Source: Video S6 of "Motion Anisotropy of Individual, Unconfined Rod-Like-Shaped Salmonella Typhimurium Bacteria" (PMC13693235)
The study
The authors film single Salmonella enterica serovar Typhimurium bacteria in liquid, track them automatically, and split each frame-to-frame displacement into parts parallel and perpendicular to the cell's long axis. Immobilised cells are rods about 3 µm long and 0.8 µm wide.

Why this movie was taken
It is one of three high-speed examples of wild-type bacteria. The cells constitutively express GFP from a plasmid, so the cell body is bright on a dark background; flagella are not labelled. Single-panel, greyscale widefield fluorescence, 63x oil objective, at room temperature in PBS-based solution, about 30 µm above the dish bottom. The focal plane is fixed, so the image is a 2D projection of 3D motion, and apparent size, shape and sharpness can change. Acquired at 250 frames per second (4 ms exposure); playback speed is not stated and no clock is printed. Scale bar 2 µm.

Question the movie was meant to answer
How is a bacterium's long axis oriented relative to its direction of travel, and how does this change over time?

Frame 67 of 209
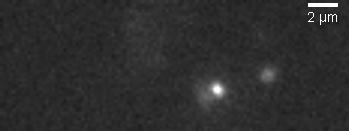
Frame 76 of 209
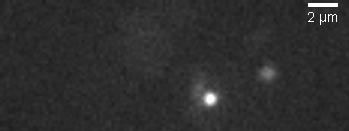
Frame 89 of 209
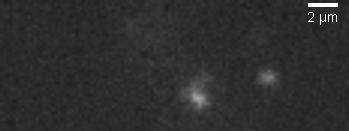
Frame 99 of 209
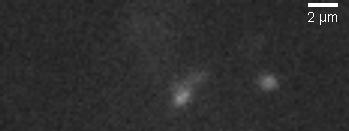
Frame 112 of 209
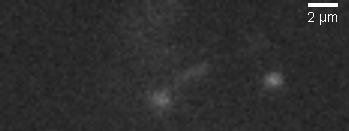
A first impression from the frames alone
One end of a bystander cell keeps pace with the passing swimmer, then is left behind: possible tow and release. Seen: from about frame 78 the dimmer cell is a streak joined in projection to the swimmer. Its outer end stays almost in place, while its near end stays roughly level with the swimmer along the path until about 102-107. By 112-113 the swimmer has moved on and the near end stops or falls slightly back, leaving a flat rod 2.5-3 µm long. Inference: flow around a swimmer should weaken smoothly with distance, so an end that matches the swimmer's advance and then stops suggests brief contact, close near-field drag or tangled flagella. The swimmer still ran at about 27 µm/s, so any load was light or short. Overlap blurs the near end, and the cell may have turned under its own flagella.

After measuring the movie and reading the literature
Swimming bacterium appears to shoulder a bystander aside
In one filmed encounter, as a Salmonella swam past a drifting neighbour the neighbour swung about 75 degrees in a tenth of a second, most likely because the swimmer came within about a cell's width and pushed it aside; depth and flagella were not recorded, so touching was not shown.

Two Salmonella meet in open liquid. One swims left; the other drifts. The drifter first looks like a small spot, as a rod seen nearly end-on would, and afterwards like a flat rod about 2.5 µm long with similar total light, so it is probably one cell that tipped over.

This is one event and nothing repeats. Depth and flagella were not recorded, so contact is inferred. In the two other fast movies with overlaps, the bystanders are spots whose turning cannot be read.

What is seen is solid. Between frames 76-78 and 104 the drifter's axis swings about 77° while its outer end stays roughly put. Alone later, its largest turn over a similar time was 30°, in 22 overlapping windows. The near end moves at 70-75% of the swimmer's pace, about 1 µm ahead of the swimmer's centre, and leaves the path sideways. The swimmer stays about 0.82 µm, one cell width, from the rod's axis in projection until frame 100. I tested the fitting by adding known rods to real swimmer images: a static rod, a trailing end and changing spacing were all recovered, so these features are not made by the fit. The sharp stop at about frame 102 is less secure, because the same test can produce a false kink.

The tow idea is therefore weakened but not excluded: a trailing end was not seen, yet sticking near the swimmer's front remains possible.

A simplified flow model favours a very close pass. At 1.2-2 µm depth offset, none of 224 runs turned the rod by 55°. With offsets up to 0.8 µm, 6 of 168 runs with a contact force matched rotation, displacement and spacing together, against none of 168 with flow only. This cuts both ways: 162 contact runs failed, a plain collision without wobble moved the rod along the path when it really went sideways, and the matching runs need a wobble rate that I could not measure. Contact can explain the event; the model does not prove it.

The paper does not discuss encounters. Figure S16C appears to plot this swimmer, and its opening angle climbs during and after the encounter; any link is untested. Figure S15 shows no encounter. Bacteria pushing beads at close range is published (PMC11509676), so this is a single new example of a known kind, better called 'push aside and pass' than 'tow and release'.

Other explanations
1. Tow by adhesion or tangled flagella then release (first reader): about 10%. For: near end moves at 70-75% of swimmer pace and then stops; adhesion near the swimmer's front pole is not excluded, since the near end is about level with where that pole could be. Against: a trailing end would have been detected and was not seen; the end moves away from the path; the swimmer's speed rises gradually (17 to 29 µm/s over frames 81-105) without a jump; the apparent sharp stop can arise from the fit.
2. Near-field flow from the wobbling body without contact: about 15%. For: 3 of 168 flow-only runs at 0.4-0.8 µm and 6 at 0 µm gave the rotation (9 in all). Against: 0 of 168 gave rotation, displacement and spacing together; the model is crude, so this is not an exclusion.
3. Bystander's own flagella: about 6%. For: wild type; a 30° turn occurred with no swimmer near. Against: timing, and slow drift before and after.
4. Brownian turn: about 1%; six times the 12° rms.
5. Overlap artefact: about 2%; the synthetic static rod was recovered as static.
6. Flow from several µm away: under 1% on the model.

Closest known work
Nearest opened: PMC11509676 (passages): in dilute Serratia at an air-water interface, near-field collisions and sustained pushing drive large jumps of colloids, with bacteria found behind the pushed particle. Same: close-range pushing of a passive object by a swimming bacterium. Differs: spheres, 2D interface, no rotation. Left as new: only one 250 fps example of a rod-shaped cell swung by a passing swimmer in bulk.
Opened: PMC4992151 (passages): Chlamydomonas carries 1 µm beads about 7-13 µm after close encounters. Same: close-range carriage and release. Differs: large front-flagellated alga, much longer carriage; it also cites earlier bacterial-bath work on coupled translational and rotational diffusion, which I did not open.
Not opened (abstract openings only): PMC9400583, contacts with rods reorient an active particle; PMC10893016, elongated particles in collective active flow.
No search (25-27, 31-34, 36-37) found the same event; these search only open titles and abstracts.

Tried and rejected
Free-length fits: components swap before frame 78 and at 90-95, replaced by fixed-length fits. Sharp release as evidence: demoted, because fit errors can create kinks. Plain coplanar collision without wobble: rotation fits, displacement does not. Wobble frequency: no clear peak, largest bin 3-6% of power, so modelled over 0-30 Hz. Repeats: in other5 a bystander shows little net shift through the overlap by eye; in other4 one shifts about 20 px in 66 frames against 6 px rms when alone, but its identity through the overlap is not secure and rotation could not be read (aspect ratio 1.0-1.4). The negative on repeats is therefore weak.

